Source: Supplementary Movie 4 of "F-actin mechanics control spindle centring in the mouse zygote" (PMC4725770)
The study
The authors fertilise mouse eggs in vitro, film the one-cell embryos live, and test what actin, myosin, microtubules and the mechanics of the cell do in positioning the two pronuclei (the separate maternal and paternal nuclei) and later the spindle of the first division.

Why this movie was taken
It is part of the description of the cytoplasm at the pronucleus stage. A control, untreated embryo was injected with inert fluorescent latex beads (0.1 µm across, white) and filmed 2-3 h after the pronuclei formed, early in their migration. The beads are passive tracers; the caption mentions no other marker, and the pronuclei are not labelled. Single panel: a grey disc on a black background. One confocal plane every 556 ms, 400 frames, so about 3.7 min; beads can enter or leave the plane. The methods describe spinning-disk live imaging at 37 °C. No clock or scale bar.

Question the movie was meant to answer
How do inert beads behave in the zygote cytoplasm at this stage: do they move, and if so how fast and in what pattern?

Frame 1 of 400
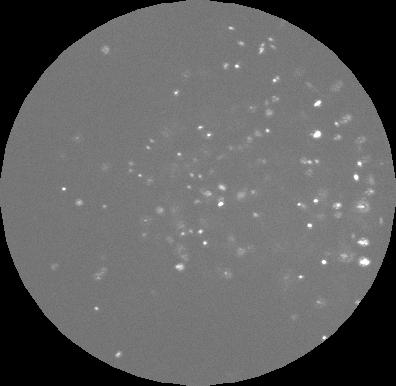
The one-cell mouse embryo has to bring its maternal and paternal pronuclei from the periphery toward the cell centre, through a crowded cytoplasm about 70-80 µm across. From other work, that cytoplasm holds an actin meshwork, myosin motors, vesicles and organelles, and microtubules that grow without the classical centrosomes found in most animal zygotes. The inert 0.1 µm beads have no intended motor attachment, so they report what their surroundings do to them. Beads caged by a stiff network would jitter in place, and in a fluid they would diffuse. Motors stirring the network would make them wander farther than heat alone allows, while bulk flow would carry neighbours along together.

At this point, early in pronuclear migration, the cytoplasm has beads spread deep into its interior as well as toward the edge of the disc, so many regions can be sampled at once. That edge has exactly the same outline in the study's other bead films, so it is an imposed mask; it probably lies near the cortex, but the cell surface itself is not seen. Beads are denser in one half of the cell, which probably reflects where they were injected and incomplete mixing. The small sharp spots are probably single beads or small groups in focus, the largest bright ones probably clumps, and the hazy ones lie off the focal plane. Pronuclei should exclude beads, but sparse areas cannot be assigned to them without a label. One frame cannot show whether the cytoplasm is moving.

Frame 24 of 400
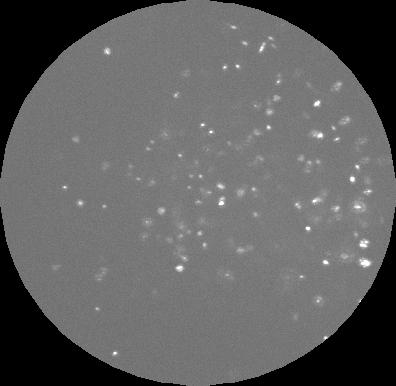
The cytoplasm is moving, but it slows its tracers strongly: over about 13 s most beads keep their neighbours and shift by only a few tenths of a micrometre, the farthest by roughly 1 µm if the disc spans the whole cell. A free 0.1 µm bead in water would wander more than ten micrometres in that time, so crowding and probably the actin meshwork hold these back. They are not simply rattling in fixed cages, though: the typical displacement doubles between about 2 and 10 s, as in slow random wandering, instead of levelling off.

The shifts are not all independent. Two adjacent beads in the interior move together in one direction, while several near the bead-rich edge move the opposite way, and others barely change. This rules out simple drift of the whole embryo and suggests patches of network being displaced together, perhaps by myosin or by a slow local flow.

One bright cluster resolves into a sharp spot beside a hazy one, so its beads are separating, or the cluster is turning through the focal plane. No bead makes a long, motor-like run.

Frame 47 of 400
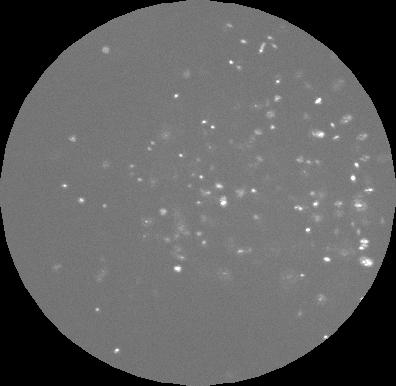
The cytoplasm keeps shuffling its tracers locally without streaming. Over about 13 s most beads again make net shifts of only a few tenths of a micrometre, assuming a cell about 75 µm wide. Two interior beads closed from roughly 2 µm apart to 1 µm in about 4 s, then separated again while the pair also shifted. That back-and-forth weakens my earlier picture of patches moving as units: neighbours can share some displacement yet still move relative to each other.

Near the bead-rich rim, one bead barely moved for several seconds, then advanced about 1.5 µm, near 0.2 µm/s, toward a neighbour that hardly shifted. Such a late, local push could come from myosin pulling on actin, a passing vesicle or escape from a cage; these tracks cannot choose between them. The crowded cytoplasm is therefore probably a yielding, stirred medium. The cluster that was resolving earlier has spread into more distinct spots, though beads entering focus could contribute.

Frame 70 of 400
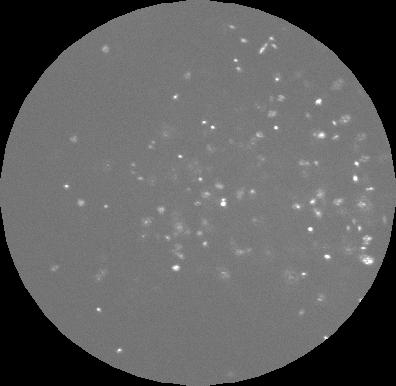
The cytoplasm now sends one tracer on a fast local excursion while it keeps shuffling the rest. Near the bead-rich edge, a bead that first jiggles in place travels about 3 µm toward the periphery in 5 s, near 0.6 µm/s (75 µm cell assumed), and ends against two neighbours that hardly shift. It stays visible in every frame, so it is one bead. A passing organelle or a local actomyosin pull would explain so isolated a movement, though its path is uneven and it need not have been carried by a motor directly.

Around it, several beads shift toward the periphery by roughly 0.5-0.7 µm in 13 s. One among them moves slightly the other way, and an interior pair about 2 µm apart holds nearly still. Whole-embryo drift would have carried them all, so this bias probably reflects slow local flow or a moving stretch of network. Another bead waits a few seconds and then travels about 0.9 µm at roughly 0.1-0.2 µm/s past a neighbour under 2 µm away that barely shifts.

A bright interior cluster resolves into two spots, and some sharp beads blur, so beads also move through the focal plane.

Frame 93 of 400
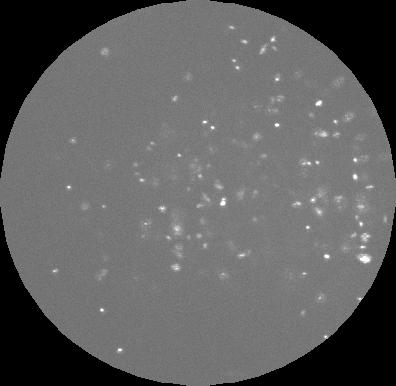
The cytoplasm combines slow shared displacement with faster local agitation. Beads along the bead-rich edge mostly shift parallel to it by about 0.3-0.8 µm in 13 s (75 µm cell assumed), while several beads on the opposite side shift the other way. That could be slow circulation, but a slight rotation of the whole embryo would look similar, so my first reading of opposed shifts excluded translation, not rotation.

Rotation cannot explain neighbours that behave differently. Near the rim, one bead holds for about 6 s, then advances about 0.6 µm while a neighbour 3 µm away moves much less. In another group with spacings near 2 µm, one bead creeps steadily while a dimmer partner, the bead that travelled outward in the last interval, reverses repeatedly, moving up to about 1.3 µm within 2 s. Such reversals suggest a loose pocket jostled by motors or organelles rather than directed transport. Elsewhere, an interior pair again stays nearly still, so the mobility remains patchy.

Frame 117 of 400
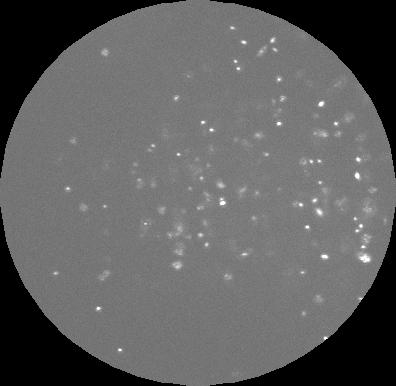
The cytoplasm now shows a faster kind of movement on top of its slow shuffling. In the bead-rich half, a bead that has sat for several seconds about 2 µm from a sharp neighbour leaves abruptly and comes to rest about 3.4 µm from it, while the neighbour barely shifts. It covers about 1.7 µm in roughly 1 s, near 1.5 µm/s (75 µm cell assumed), well above the earlier advances. It is caught part-way as a dim streak and its old place empties, so it is probably one bead and not a second one entering the plane. That fits a brief push or drag, perhaps from a motor-carried vesicle or a contracting actin patch, but it is a single short step.

Elsewhere, net shifts over 13 s remain mostly 0.2-0.7 µm. Several beads near the dense edge move toward the periphery, one of them by about 1.6 µm, whereas another deeper in that half moves inward. One bead in the sparse half shifts about 0.7 µm while another nearer the edge stays put. This mixture cannot be rotation alone, so the surrounding material is being displaced locally.

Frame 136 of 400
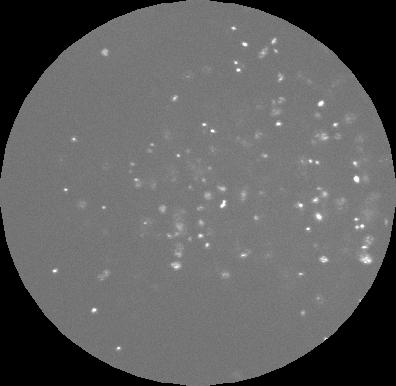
The cytoplasm carries many beads in a slow circular pattern, opposite in sense to the one around frame 93, but it shears and does not turn as one solid body. Over about 11 s, beads along the bead-rich edge and some further in shift up to 0.7-0.9 µm one way (75 µm cell assumed), while most peripheral beads in the opposite half shift 0.3-0.8 µm the other way. Some beads in both halves stay almost fixed, so slight embryo rotation could supply part of this motion but not all of it; slow cytoplasmic flow probably contributes.

Local agitation adds to it. The bead that jumped at about 1.5 µm/s does not travel on. It swings back about 1.1 µm within roughly 1 s, returns, and then drops back again by a similar distance over a few seconds. Such swings suggest a loose pocket more than sustained transport. In a tight trio near the rim, one bead moves roughly 0.8 µm in 3 s, about 0.25 µm/s and against the nearby drift, then stops while its two partners barely move. Another bead advances about 1.2 µm with a brief reversal as a neighbour 3.5 µm away holds still. Intermittent pushes by actomyosin or organelles would fit these, and so would passive escape from a pocket.

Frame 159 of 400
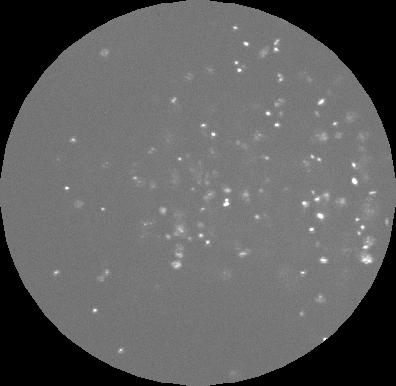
The cytoplasm's slow circular pattern does not persist, so whole-embryo rotation looks still less sufficient as an explanation. Over about 13 s, a band of beads from the cell centre toward the bead-rich edge creeps steadily outward by 0.3-1 µm (75 µm cell assumed). An adjacent pair instead moves about 0.8 µm along the edge, opposite to the 0.4 µm shift of rim beads beyond it. The sparse half's peripheral beads go in mixed directions. Slow regional flow or network deformation that changes over tens of seconds fits better.

Within this shear, agitation remains local. In the tight trio near the rim, one bead waits, then moves about 1.2 µm in 3 s, near 0.4 µm/s, and stays there while its two partners barely move. Another bead comes into focus and shifts about 1.2 µm in 2 s beside a still neighbour, if it is one bead throughout. An interior pair separates from roughly 2 to 2.7 µm. Brief actomyosin or organelle pushes probably drive the steps, though cage escape remains possible.

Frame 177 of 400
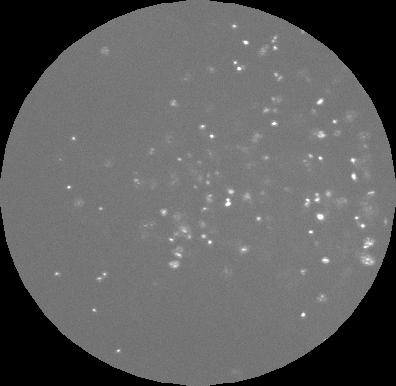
The cytoplasm deforms unevenly: stretches of it slide along while single beads are jostled inside them. Over about 10 s, two rim beads in the bead-rich half shift roughly 0.85 µm along the edge together, keeping their spacing (75 µm cell assumed). Clumps further along that rim shift only about 0.4 µm, the other way and slightly outward. Rotation of the embryo cannot produce that divergence, so slow local flow or a strained actin network is more likely.

Within the tight rim trio, one bead creeps about 1.2 µm over 7 s, near 0.17 µm/s, until it can no longer be separated from its partner, while the other two barely shift. This approach is steadier than the earlier steps, and need not mean attachment. Another bead jumps about 1.1 µm within 2 s, partly reverses, then dims out of focus, as a neighbour under 3 µm away creeps smoothly. Such a reversal fits jostling by organelles or motor-driven actin better than sustained transport.

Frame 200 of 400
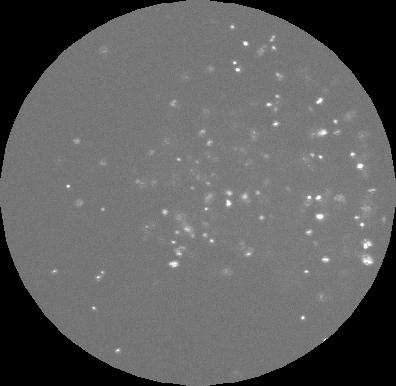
The cytoplasm can move a tracer steadily as well as in steps. Near the edge of the bead-rich half, one bright bead creeps along the boundary throughout the interval, covering about 2.3 µm in 13 s, near 0.18 µm/s (75 µm cell assumed). Its neighbour, 3 µm away, follows the same path but covers only about half the distance, so their spacing narrows. Beads and clumps about 8 µm further along the rim scarcely move, and most in the sparse half shift far less, which argues for local shear over rotation. A slow flow or a contracting actin network probably carries the two, and a passing organelle may add to the faster bead's motion. Direct hauling by a motor is possible but not required.

Two beads near the cell centre meanwhile creep inward together by about 1-1.3 µm and lose focus, so this local displacement also has depth. Elsewhere, one bead swings back nearly 1 µm and then advances again, while a bead 3 µm away barely shifts, so local agitation continues alongside the slow shared motion.

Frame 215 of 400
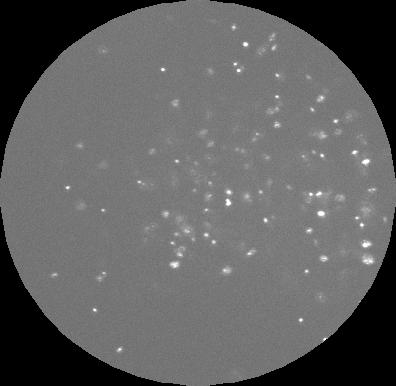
The zygote moves one tracer in a fast directed run, which its cytoplasm had not clearly done before. In the sparse half, a hazy bead that had kept its place leaves it abruptly, runs about 5 µm along a nearly straight line in 2-3 s, then stops in sharp focus and creeps back about 0.8 µm over the remaining 6 s. It is visible in each successive frame, streaked at top speed, and nothing is left at its old place, so this is almost certainly one bead. It averages about 2 µm/s and peaks near 3 µm/s (75 µm cell assumed), while beads about 5 µm away shift 0.5 µm or less. Because it sharpens as it goes, it also moves in depth. That speed favours hitchhiking on a motor-carried organelle, perhaps on a microtubule, over caged jitter. It far outlasts the single step near frame 117.

Elsewhere, slow shear continues. The bright bead near the bead-rich edge, probably the one followed earlier, advances about 1.2 µm in 4 s and then stalls, so its transport was not sustained.

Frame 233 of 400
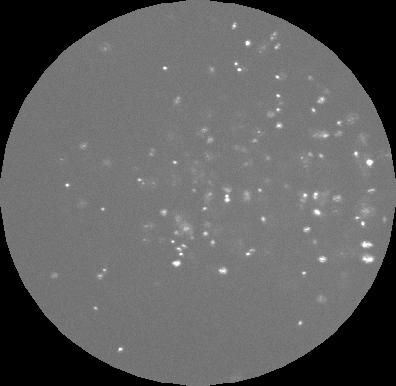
The zygote's cytoplasm is back to slow, sheared displacement, with no fast run. The larger pattern again looks like slow circulation: over 10 s many beads near the periphery shift 0.3-0.8 µm in the same rotational sense (75 µm cell assumed), the sense seen near frame 136, so this pattern recurs, and slight embryo rotation could contribute.

The bead-rich half also stretches internally, which rotation cannot do. A large bright clump moves about 0.8 µm inward in the first 5 s, near 0.16 µm/s, then stalls, while a bright bead about 10 µm away near the edge stays put and then creeps roughly 0.6 µm outward. Beside the clump, two neighbours also move inward by about 1.1 and 0.7 µm, widening their gap from 1.5 to 2 µm. Local pulling within an actomyosin network, easing before the network recoils, would fit, but so would uneven flow.

In the sparse half, sharp beads shift at most about 0.7 µm, and the bead that ran at 2 µm/s stays near where it stopped. The run was therefore brief, as expected of a transient ride on an organelle.

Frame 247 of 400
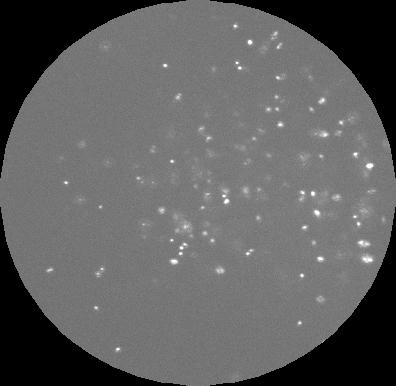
The cytoplasm keeps circulating slowly in the same rotational sense as in the last interval, so the pattern now spans nearly 20 s. Over about 8 s, many beads around the periphery shift 0.2-0.7 µm (75 µm cell assumed), and slight embryo rotation could still supply some of that.

Rotation cannot account for the local differences. Near the bead-rich edge, the bright bead creeps about 0.7 µm along the boundary while a neighbour 3 µm away moves only about 0.2 µm, and a close pair near the cell centre gradually separates from roughly 0.7 to 1.2 µm. The surrounding material is therefore yielding, probably under uneven flow or actomyosin stress.

One tracer is also pushed in a short step. At the sparse half's periphery, a hazy bead holds for about 1 s, moves roughly 1 µm in 2-3 s as it sharpens, then nearly stalls, while beads about 9 µm away shift 0.5 µm. That fits a passing organelle or local network pull better than sustained motor transport.

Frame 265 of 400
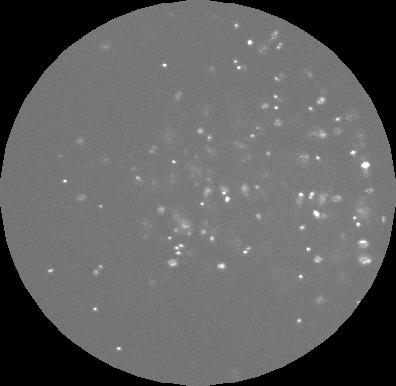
The cytoplasm near the bead-rich edge now yields mostly inward, and the circular pattern of the last 20 s has faded. Over 10 s, the large bright clump at that edge and several beads around it creep inward, mostly by 0.6-0.9 µm (75 µm cell assumed), while rim beads and clumps 11-18 µm further along shift less than 0.5 µm. Sparse-half beads move at most about 0.7 µm, with no common circular direction. A stretch of actomyosin network pulled inward would explain this, as would a slow local flow; embryo rotation alone would not.

Within that region, one bead holds for about 2 s, then moves steadily about 1.6 µm at roughly 0.2 µm/s, sharpening as it enters focus. A larger neighbour about 3 µm away moves only 0.5 µm, so the push is local. Another pair gradually separates from 1.6 to 2.2 µm. No fast run recurs, so rapid transport is rare beside this slow deformation.

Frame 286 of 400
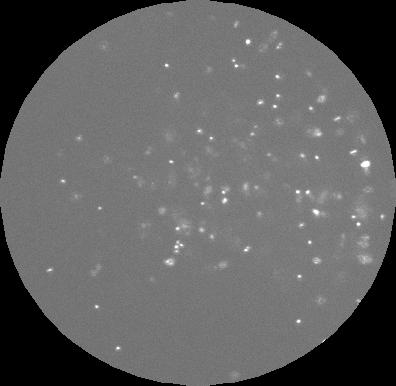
The zygote's cytoplasm again delivers abrupt local steps within slow, uneven displacement. In the bead-rich half, one bead stays nearly still for about 5 s, jumps roughly 1.3 µm in 2 s (near 0.6 µm/s, 75 µm cell assumed), then slips back about 0.3 µm and settles. A cluster initially under 3 µm away shifts only about 0.4 µm, in roughly the opposite direction. A brief pull by actomyosin or a passing organelle, followed by elastic recoil, would explain this; escape into a neighbouring pocket could too.

Nearer the cell centre, a bead beside a close trio dims and moves about 1.5 µm in 2-3 s until it lies against the trio, then stays. It can be followed throughout, so it is one bead slipping into a new place.

Two neighbouring beads meanwhile creep inward together by 0.8-0.9 µm, nearly keeping their spacing, while a bright clump about 4 µm away moves half as far. Some beads sharpen as others blur, so displacement also crosses the focal plane. No sustained run appears.

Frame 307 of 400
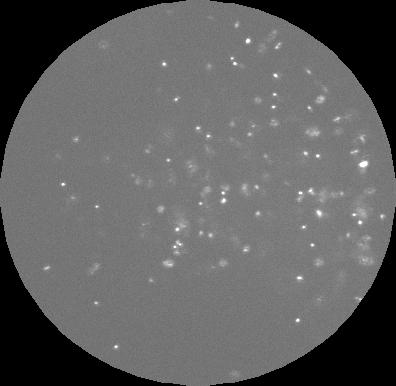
The cytoplasm is now stretching apart slowly: over about 12 s, a group of beads and a clump inside the bead-rich half shift 0.5-0.8 µm outward (75 µm cell assumed), while many beads from the centre into the sparse half shift 0.4-0.7 µm the opposite way. Neither drift nor rotation of the whole embryo could produce this divergence. It fits a strained actomyosin network or slow uneven flow. The bead-rich interior crept inward around frame 265, so the drift direction does not persist.

Within the outward-moving group, a pair about 1.8 µm apart stays still for nearly 2 s. It then steps about 0.6 and 0.9 µm within roughly 2 s, separates slightly and holds its new place, while the clump 4 µm away creeps steadily. A brief shared pull or a passing organelle would explain such a coupled step. Nearby, another pair closes from roughly 2.7 to 2.3 µm, mostly late in the interval. No fast run appears.

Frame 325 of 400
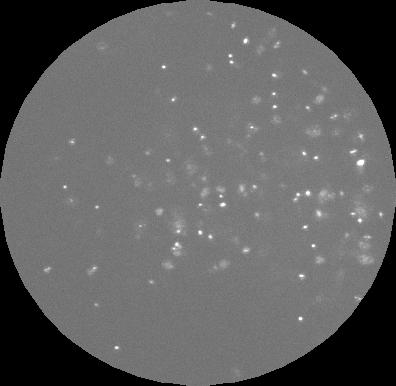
The zygote's cytoplasm has gone back to slow circulation, now in the opposite sense to the one around frames 233-247: over 10 s, beads around much of the periphery shift 0.3-0.7 µm in a common rotational direction (75 µm cell assumed). The cell therefore has no fixed direction of streaming. The stretching seen in the last interval has eased, since the clump that crept outward in the bead-rich half now holds still. Slight embryo rotation could supply part of the rim motion.

The interior breaks that pattern. Two neighbouring beads close to the cell centre stay almost still for about 5 s and then shift together by about 0.7 µm, against the circulation, while beads a few micrometres away move about 0.3 µm. Further out, one bead creeps steadily about 1.2 µm, near 0.12 µm/s, twice as far as the partner it approaches. So gradual shear and delayed local displacement operate at once, probably from uneven flow and intermittent actomyosin pulling, though passing organelles could contribute. No fast run appears, so rapid transport stays rare here.

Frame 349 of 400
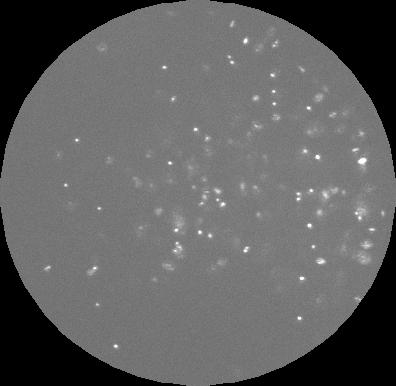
The cytoplasm still shears locally, but the circular pattern has faded. Over 13 s, beads along the bead-rich rim shift mostly 0.4-0.7 µm along the edge (75 µm cell assumed), while those elsewhere around the periphery barely move or share no rotational sense. One rim bead appears to advance about 1.7 µm in small stages, roughly three times as far as its neighbours.

The interior also yields unevenly. One bead creeps about 1 µm, near 0.08 µm/s, while another 4 µm away hardly shifts, and a pair near the centre gradually widens from 2 to 2.7 µm as one member blurs. Slow network deformation or uneven flow would fit.

In the sparse half, one bead holds still for over 10 s, then steps about 0.8 µm inward within the last 2-3 s, near 0.4 µm/s. Its long pause fits caging broken by a passing organelle or an actomyosin pull, though chance escape remains possible. No fast run appears.

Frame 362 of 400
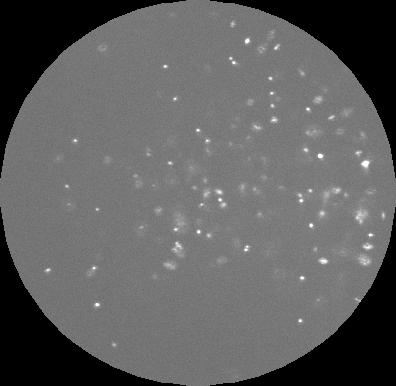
The cytoplasm shows patches moving almost as units, sheared against one another. In the bead-rich half, four beads strung over about 8 µm drift inward together by 0.5-0.8 µm in 7 s (75 µm cell assumed), largely keeping their spacing, which fits a shared stretch of actomyosin network or slow flow. A hazier bead about 4 µm away creeps steadily in the same direction by roughly 1.4 µm, near 0.2 µm/s, and blurs, so coupling within the patch is loose.

Material nearer the edge moves differently. The large bright clump there barely moves for 3 s, then shifts about 0.8 µm outward and along the rim. Further along, a rim bead creeps about 1.1 µm, roughly twice as far as the neighbouring clump it approaches. Sparse-half beads shift less than 0.5 µm with no common rotational sense, so whole-embryo rotation is a poor explanation. No fast run appears; active network stress or uneven flow probably dominates.

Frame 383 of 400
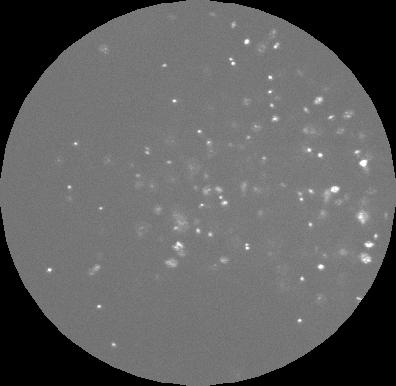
The cytoplasm still pushes single tracers locally, even where the larger shared motion has stalled. The four beads that drifted inward together in the last interval now shift no more than about 0.4 µm in 12 s (75 µm cell assumed), so that pull or flow lasted only seconds.

Elsewhere in the bead-rich half, one bright bead holds for about 4 s, moves roughly 1.1 µm along the edge at near 0.2 µm/s, then stalls. A neighbour 5 µm away hardly shifts, and rim clumps about 8 µm off creep slightly the other way. Another bead waits about 9 s, then steps 0.6 µm toward a still partner. A rim bead instead creeps outward about 1 µm at 0.1 µm/s. Intermittent actomyosin pulls or passing organelles fit this mix, though cage escape could explain the steps.

Sparse-half beads shift mostly 0.3-0.7 µm, many of them inward. No fast run appears, so the 2 µm/s run remains exceptional.

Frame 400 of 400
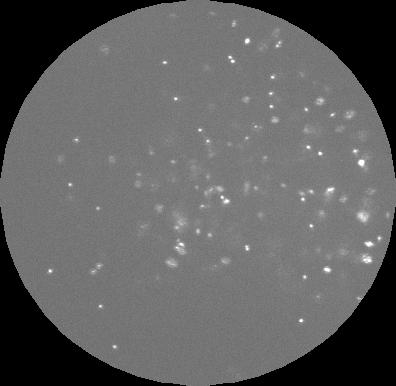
The zygote ends the movie as it began, with its cytoplasm displacing inert beads locally rather than streaming them in one direction. Near the bead-rich edge, one bright bead advances about 1.2 µm along the boundary within the first 3-4 s, near 0.35 µm/s, then stalls (75 µm cell assumed). A neighbour about 4 µm away shifts only 0.5-0.6 µm, and rim clumps about 8 µm away barely move. The large bright clump instead waits nearly 3 s, then creeps about 0.8 µm inward as its outline changes. In the sparse half, some hazy beads shift about 0.75 µm toward the centre while a nearby bead moves 0.5 µm outward, so local shear persists.

Over 3.7 min, this cytoplasm behaves like a crowded, yielding medium that moves its tracers mostly as slow random wanderers. Their displacement grows as the square root of time up to about 50 s, and one 13 s move does not predict the next. Neighbours within a few micrometres share part of their movement, and beads more than about 20 µm apart hardly any. Many of the pauses and steps noted earlier are what random wandering would produce by chance, so they need not each be a pull. Actomyosin and moving organelles probably drive much of the agitation, but a control embryo alone cannot separate them from microtubule transport or heat. The single 2 µm/s run is the clear exception.

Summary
The zygote's cytoplasm is crowded and yielding: it slows inert tracers about a thousandfold compared with water, yet keeps displacing them. Known from other work, it contains an actin meshwork, myosin, moving organelles and acentrosomal microtubules; none is labelled here. Over 13 s, most beads shift 0.2-0.8 µm (75 µm cell assumed). Their movement is mostly a slow random wandering: mean squared displacement grows in proportion to time from about 2 to 50 s, with an effective diffusion coefficient near 0.005 µm²/s, and one 13 s move does not predict the next. Slow shared drifts come and go on top of it, circular in one sense near 0.8 min, in the other near 1.2 and 2.2 min, and back again near 3 min. One bead ran about 5 µm at roughly 2 µm/s near 1.9 min, the clear exception.

Beads tracked through the whole film end a median of 1.2 µm from where they began (range 0.2-3.0 µm, 47 beads), and the bead-rich half stays bead-rich. The cytoplasm is thus agitated locally but hardly mixed within 3.7 min. In other work, pronuclei at this stage creep at only about 0.01-0.04 µm/min (PMC7864974), so the material around them is far more restless than their net migration.

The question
Largely answered for the pattern. The beads move: over 2 s windows the median speed is about 0.07 µm/s, and 97% of windows stay below 0.2 µm/s. The pattern is random and locally shared: beads within about 4 µm have displacements correlated near 0.4, falling to about 0.1 at 15-20 µm, without persistent streaming (frames 177, 200, 307, 362). Most apparent pauses and steps match what random wandering gives by chance. Clear faster events are few: about 3 µm in 5 s near frames 57-66, about 1.7 µm in 1 s near frame 116, and the run in frames 200-205, which is seen in every frame and is one bead.

Speeds depend on the assumed cell size, since the disc is a mask without a scale bar. Beads are followed in one plane, and slight embryo movement may add to shared drifts. One untreated embryo cannot show whether the motion is active or which motors drive it.

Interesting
1. The beads are not tightly caged at this stage, but may be loosely confined. Displacement follows a random walk up to about 50 s, then falls short: the whole-film value is about 1.5 µm (root mean square) where the same beads' 13 s moves would add up to about 2.1 µm. Moderately sure of the first part; less of the second, because beads that stay in the plane are the ones followed. Neighbours starting within 4 µm shift relative to each other by about 1.5 µm, so the medium rearranges. Three-dimensional tracking, plus actin depolymerisation, myosin inhibition and energy depletion, would test it.

2. Tracked the same way, beads in the study's films of late migration and of mitosis move less: mean squared displacement over 13 s is about four and six times smaller, with moves that tend to reverse. The cytoplasm may become less agitated or stiffer as the cycle proceeds. Low to moderate confidence: one embryo per stage, and equal magnification is assumed. Repeating the films in one embryo over time would test it.

3. The fast run ends with the bead in the sparse half, where it, or a bead in the same place after a short gap in tracking, stays within about 3 µm through frame 400. Brief carriage by an organelle, then release, would fit. The run is certain; its cause is a guess. Faster volumetric imaging with labelled vesicles and microtubules, with or without nocodazole, would test it.

4. Large areas of the sparse half stay almost bead-free. They could be unmixed cytoplasm or pronuclei excluding beads. Low confidence in choosing; a DNA label and varied injection sites would decide.

